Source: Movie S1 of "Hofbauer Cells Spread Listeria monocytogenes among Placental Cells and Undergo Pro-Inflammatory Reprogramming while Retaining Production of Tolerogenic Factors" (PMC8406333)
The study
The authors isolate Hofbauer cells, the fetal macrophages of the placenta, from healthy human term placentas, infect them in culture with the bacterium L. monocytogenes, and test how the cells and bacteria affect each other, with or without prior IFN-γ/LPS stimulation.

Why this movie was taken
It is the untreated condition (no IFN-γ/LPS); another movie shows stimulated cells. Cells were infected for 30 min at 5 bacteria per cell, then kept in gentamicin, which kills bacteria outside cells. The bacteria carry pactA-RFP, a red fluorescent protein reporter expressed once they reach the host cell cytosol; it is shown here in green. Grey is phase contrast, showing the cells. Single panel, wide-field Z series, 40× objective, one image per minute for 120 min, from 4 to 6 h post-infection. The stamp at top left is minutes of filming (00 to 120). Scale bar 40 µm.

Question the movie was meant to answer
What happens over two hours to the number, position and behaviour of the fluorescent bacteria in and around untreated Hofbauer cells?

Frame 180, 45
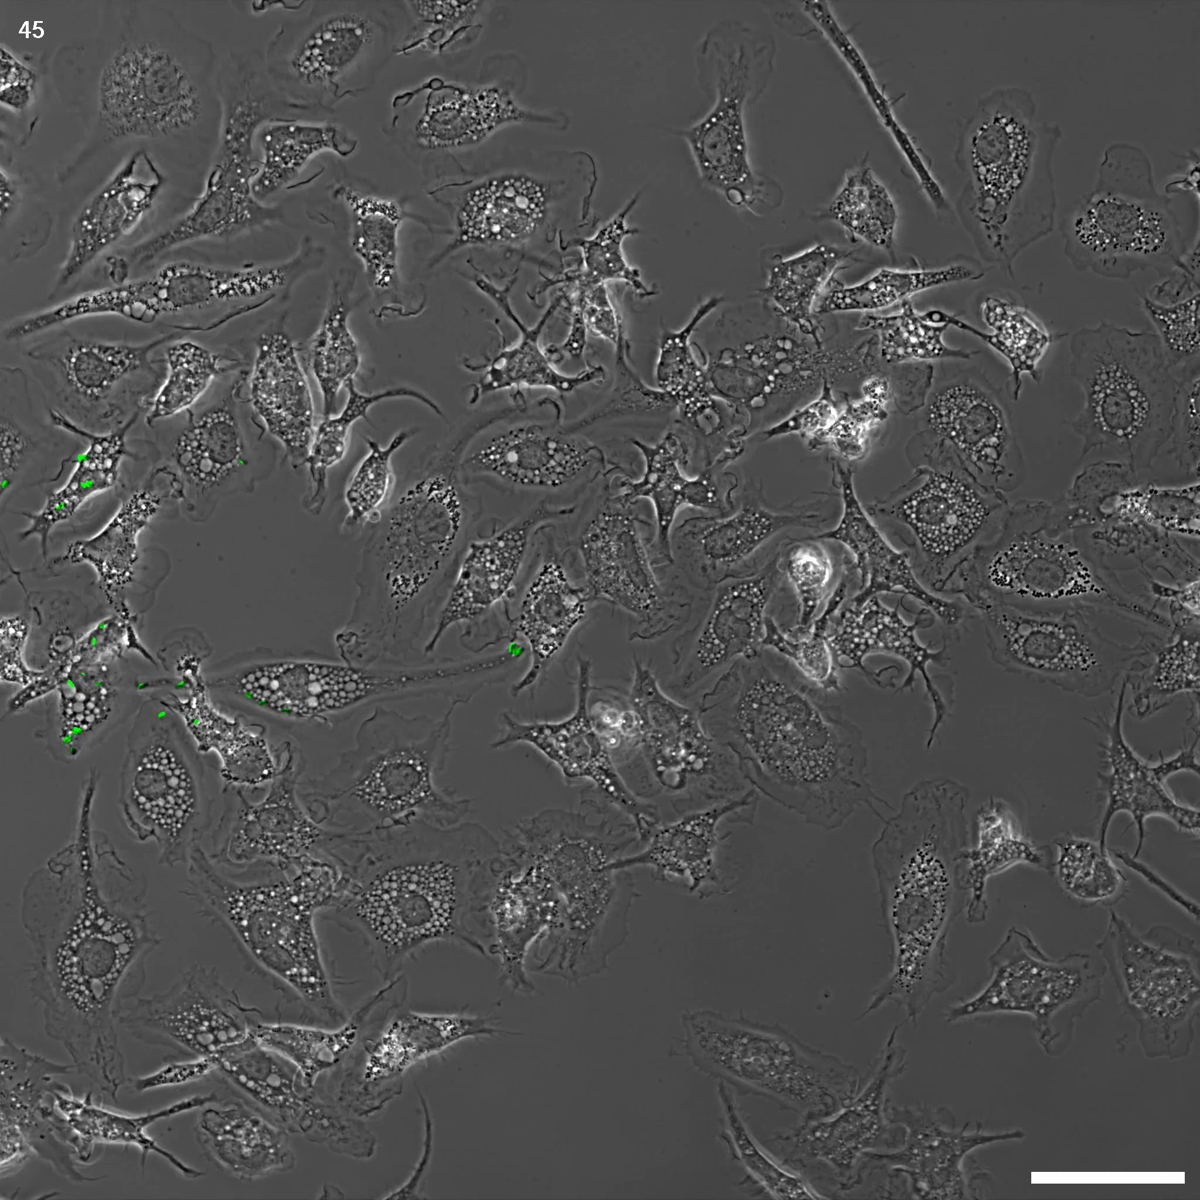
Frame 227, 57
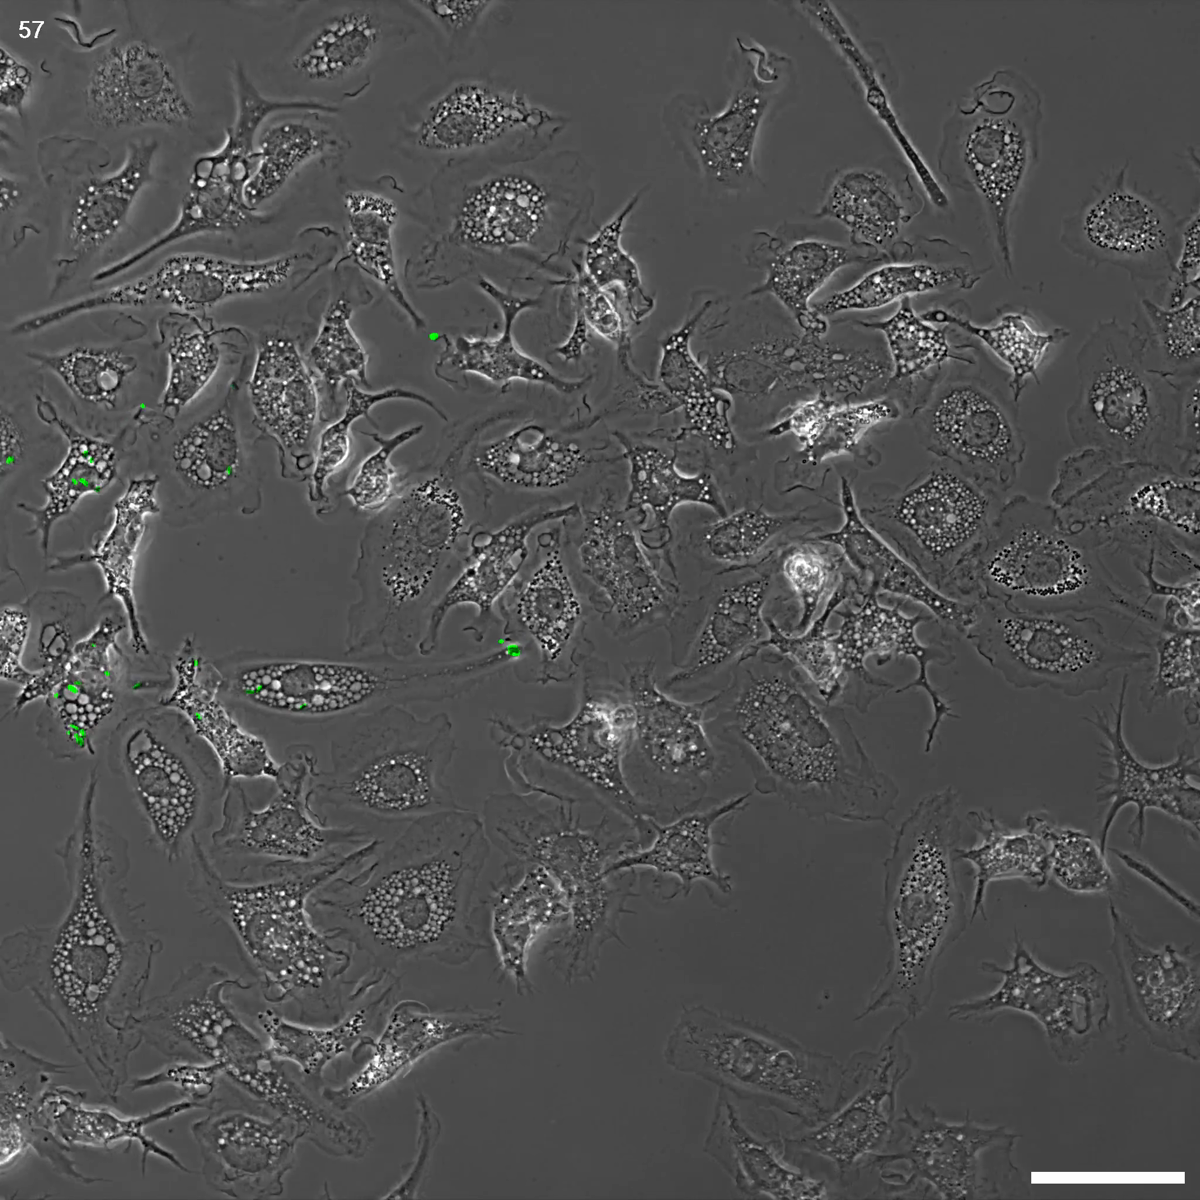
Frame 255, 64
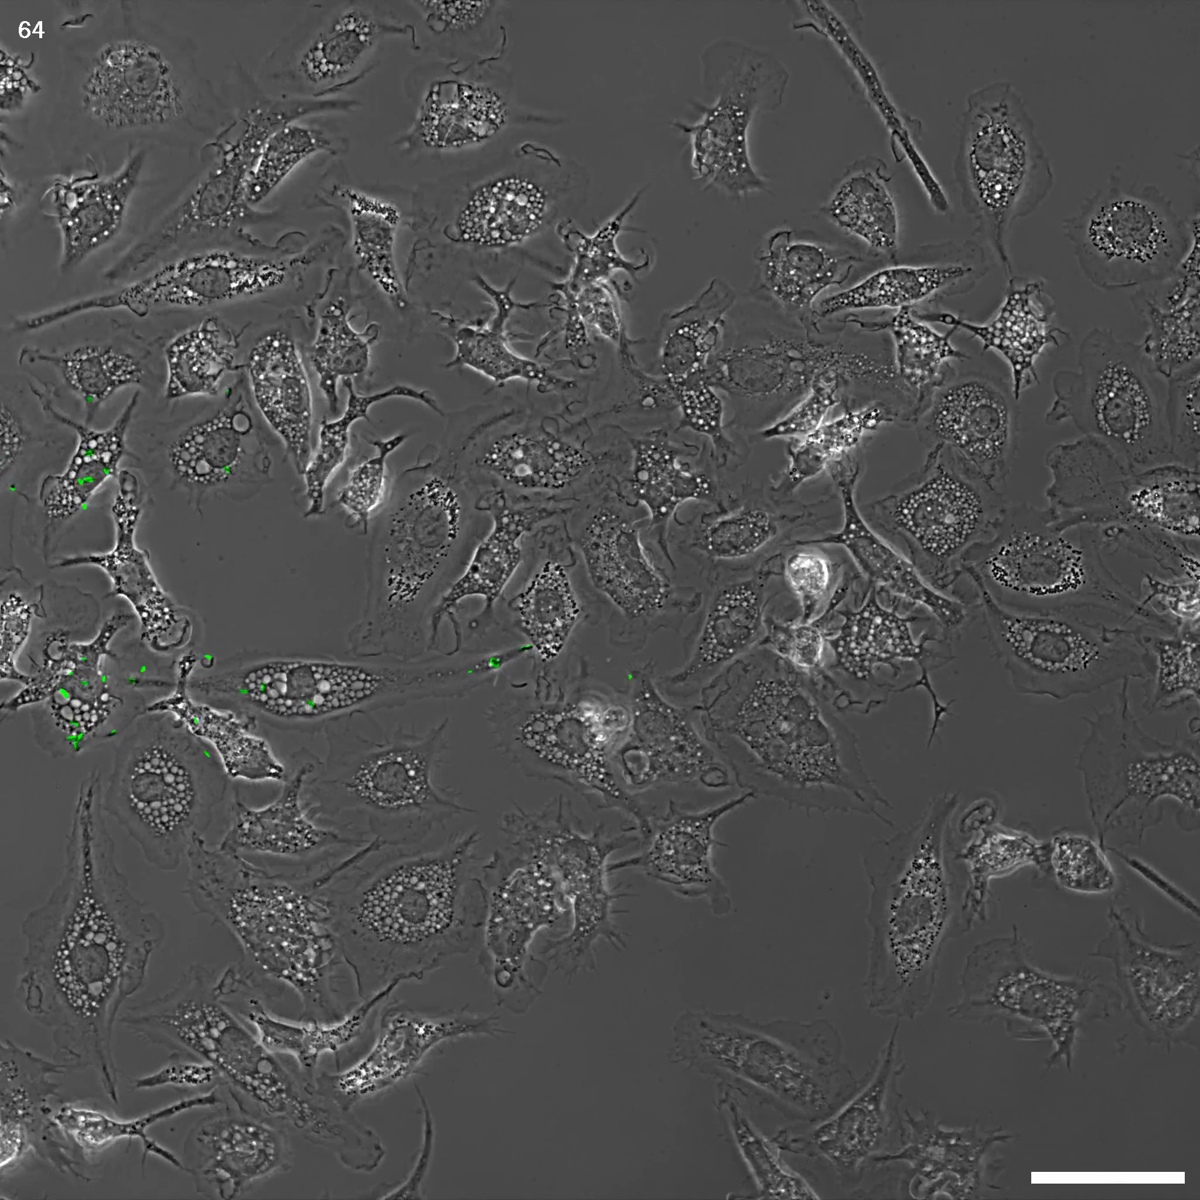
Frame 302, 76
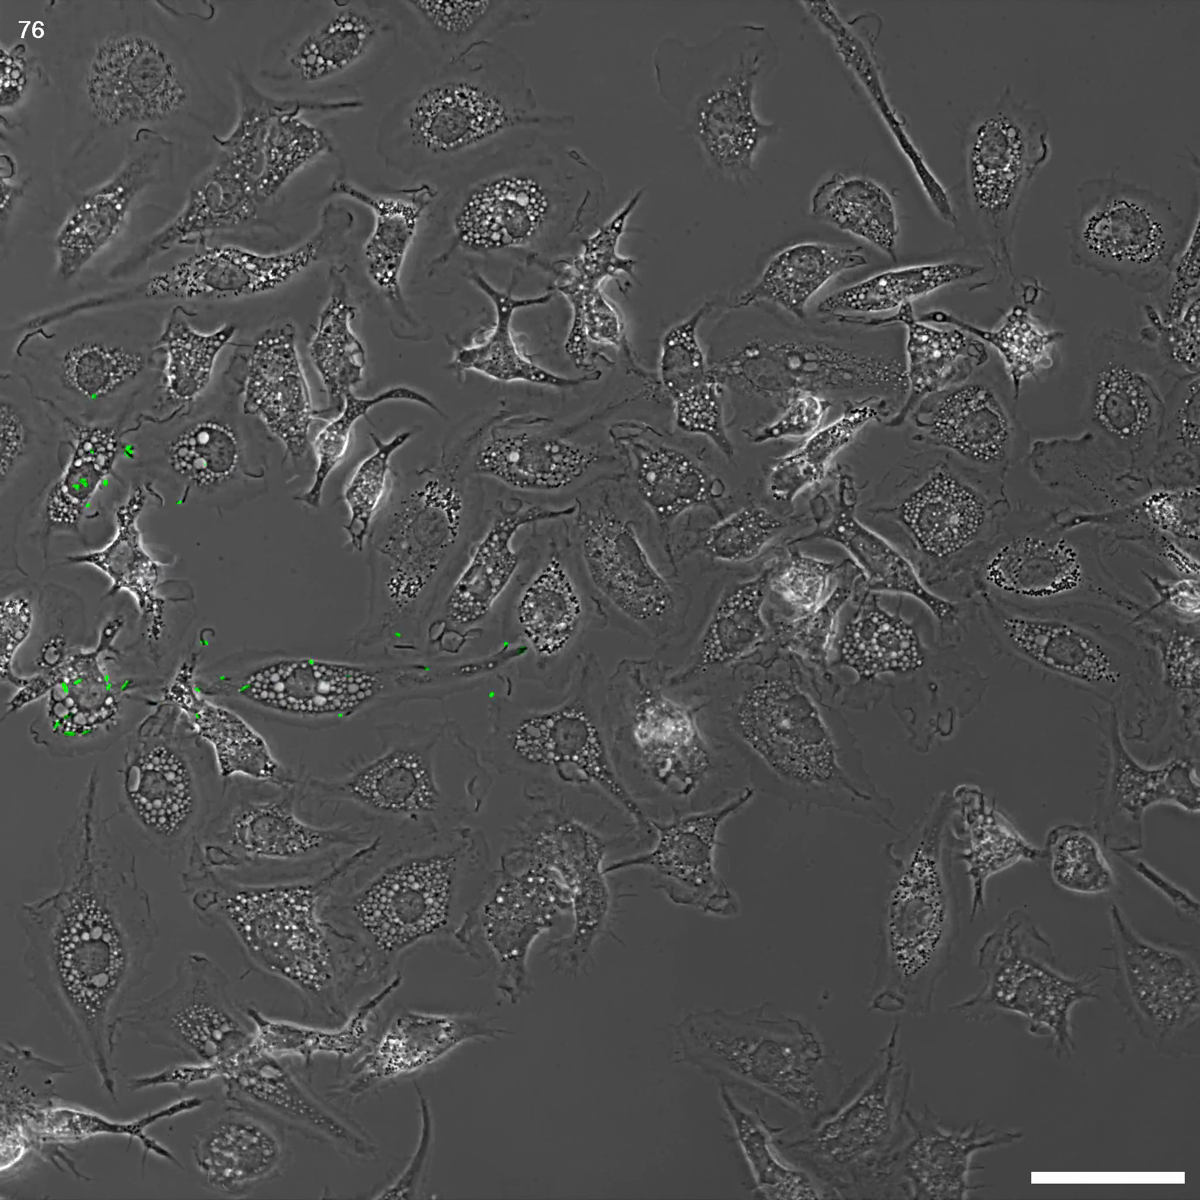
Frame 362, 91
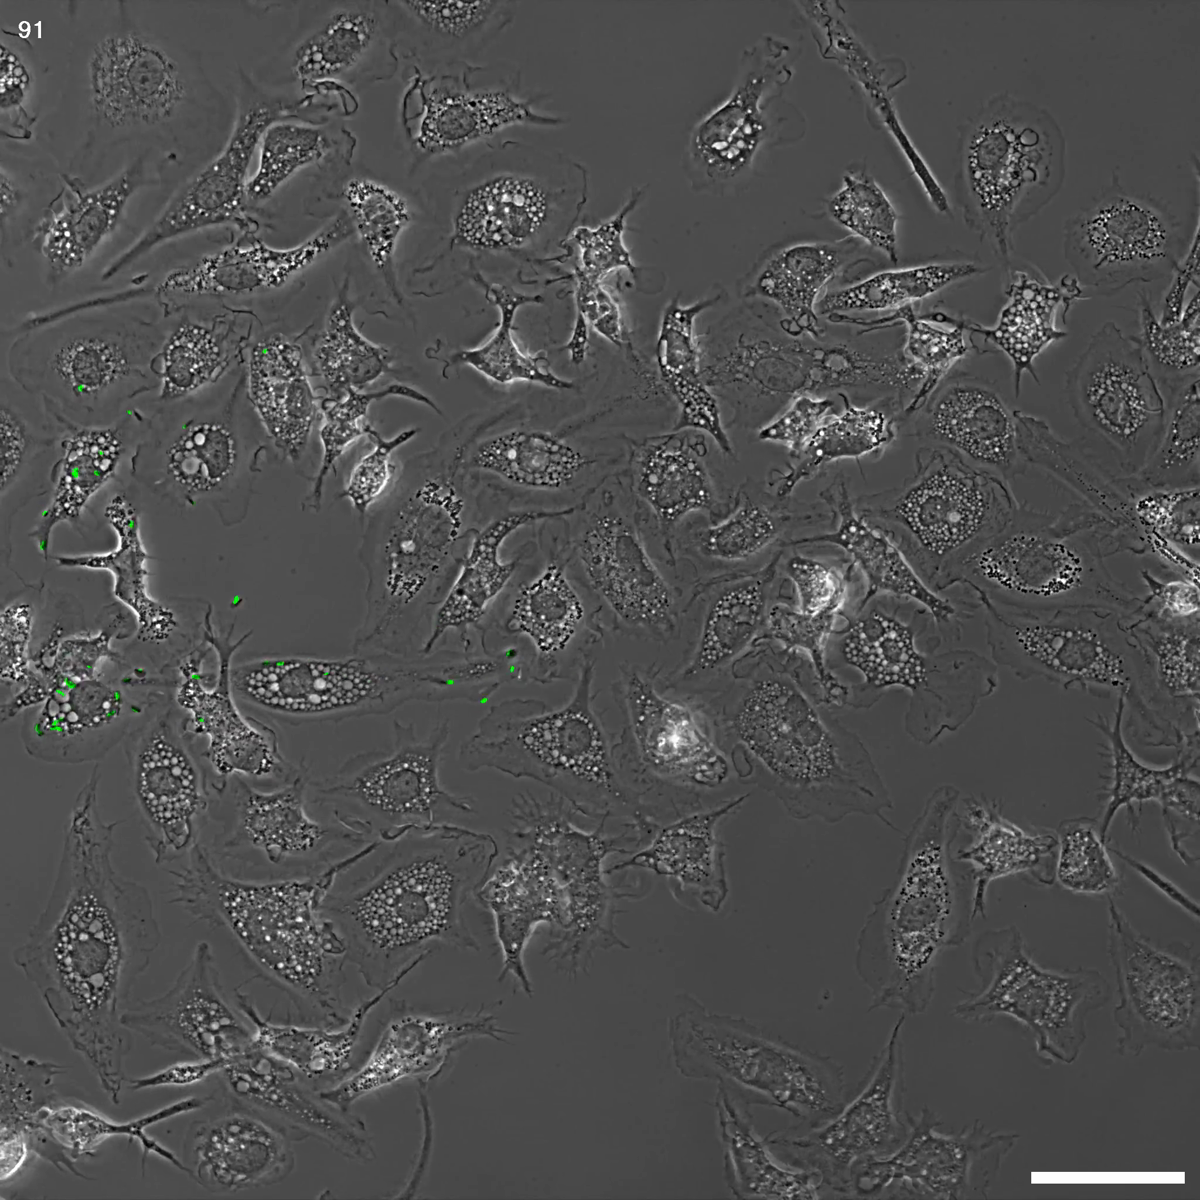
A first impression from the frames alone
Bacteria in newly infected neighbours stay parked for tens of minutes while donor-cell bacteria run at several µm per minute. Frames: signal that reaches these recipients stays over or at the edge of the body and moves with the cell. In the ruffling macrophage it is carried from about 77 min and shifts into the thin margin only from about 110. Established knowledge: after cell-to-cell spread Listeria must escape a double-membrane vacuole before moving again. Inference: the pause may be that secondary vacuole step, so Hofbauer cells could slow spread there although they do not clear the bacteria. Because the reporter protein persists, signal alone does not prove that a recipient bacterium is in the cytosol.

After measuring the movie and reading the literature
Listeria sit still in newly reached macrophages
In three of three placental macrophages examined, one Listeria that had apparently just arrived stayed with the cell for 40 to 80 minutes, but many bacteria in the heavily infected neighbours were also still for half an hour or more, so a hold-up in a vacuole is not shown.

Listeria reaches neighbouring cells in actin-driven protrusions, is enclosed there, and must break free before running again. The first reader suggested that bacteria in newly reached Hofbauer cells stay parked while donor bacteria run, perhaps in the secondary vacuole.

What cannot be tested comes first. There is no membrane, actin or viability marker and no mutant in these movies, and the pactA-RFP signal persists, so the compartment is unknown.

The dwell is seen in 3 of 3 named recipients, true parking in 2. One bacterium is caught in a ruffle of the macrophage on the elongated cell's process at 36-40 min and stays in the body until 120 min (median 0.65 µm/min). One stays at the edge of the macrophage above the slender cell from 59 to 120 min (0.45 µm/min). In the ruffling macrophage the bacterium is carried about more (1.25 µm/min) and joined across a gap by eye. An earlier track of the first bacterium switched identity at 97 min and is withdrawn.

The donor half of the claim fails as worded. In 3 of 3 heavily infected bodies, 54-80% of steps are under 1 µm and only 9-21% exceed 3 µm. At 40-80 min, 45-73% of donor detections lie in tracks parked at least 20 min, against 0-1% in shuffled frames. Runs with dark tails are real but a minority of steps.

One measurement points the other way: 2 of 3 recipients, but only 1 of 9 donor objects sampled at 60 min, stay 60 min or more, while 6 of 9 donor objects reach 32 min. The recipients were picked because they stayed, and crowding cuts donor tracks short, so this is a hint.

Movie S2 gives 1 similar event, ruffle capture then 93 min of stillness, among many parked bacteria. A rod in open space also stops and stays bright.

The paper plots the non-motile fraction in Fig 5D, about 28-42% in untreated cells; my version of its rule gives about 31%. In the parts read it does not separate recipients. The nearest study, PMC12421892, finds in epithelial cells that the vacuole breaks within minutes and the protrusion is the slow step. A vacuole wait of an hour would be unlike that, though macrophages may differ.

I put mixed motility at 50%, an enclosing compartment at 30%, surface or overlap at 15%. The claim covers three bacteria in one movie and one event in another.

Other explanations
(1) Delay in some enclosing compartment (spread vacuole, macropinosome, unresolved protrusion): about 30%. For: ruffle or ring uptake then stillness in 2 events, A and one in S2; longer dwell in 2 of 3 recipients than in most donor objects; in epithelial cells protrusion start to escape averages about 73 min canonically. Against the narrow secondary-vacuole form: there the vacuole itself breaks in about 6.4 or 2.5 min and the slow stage is the protrusion, about 66 or 45 min. (2) Bacterium on, under or beside the recipient, or in an overlapping lamella: about 15%; B and C lie at the margin. One rod in apparently open space lost its tail and stayed fixed and bright from about 102 to 120 min. (3) Autophagy or damage: about 5%; suggested by the authors for non-motile bacteria. Possible counterexample, 1 event: bacteria reach A's margin from about 92-104 min and one leaves with a dark tail at 111; it may belong to an overlapping donor process.

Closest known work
PMC12421892 (opened) is nearest: stage-by-stage timing of Listeria spread with donor and recipient membrane markers in epithelial (HeLa) cells; same question, different host cell, delay placed in the protrusion. Left as new: only that 2-3 recipients among primary placental macrophages show a long still phase, cause unknown. PMC8406333 (opened): non-motile fraction in this experiment, not by cell. PMC7580998 (opened): entry vacuoles in epithelial cells, half escape in 13 min, 12% stay over an hour. PMC6292572 (opened): review, cites macrophage efferocytosis of protrusions (PMC4151619, could not be opened). PMC5708623 (abstract only): vacuolar persistence after days of spread.

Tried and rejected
First greedy track of A withdrawn: identity switch at 97-98 min, found; the A entries in checks inherit it after that time. Growth: object area flat (A 33 to 30 px over 47-120 min, C 21 to 36, B 33 to 38); A's 73 min and C's 61 min are within one doubling (84 min), so absence of division says nothing. Two dots in A at 115 min are one again at 116. Patch registration and optical flow changed little because ruffles dominate the phase image. Automatic search for new arrivals failed in crowded fields. The 2 µm rule in the lab frame is mostly failed even by recipient C (0.5-3.1 µm per 10 min) and B (3.8-5.1 µm), because the cells move, so the paper's rule would count several of these segments as motile. Assembling an unbiased list of all recipients was not possible by eye or by script.

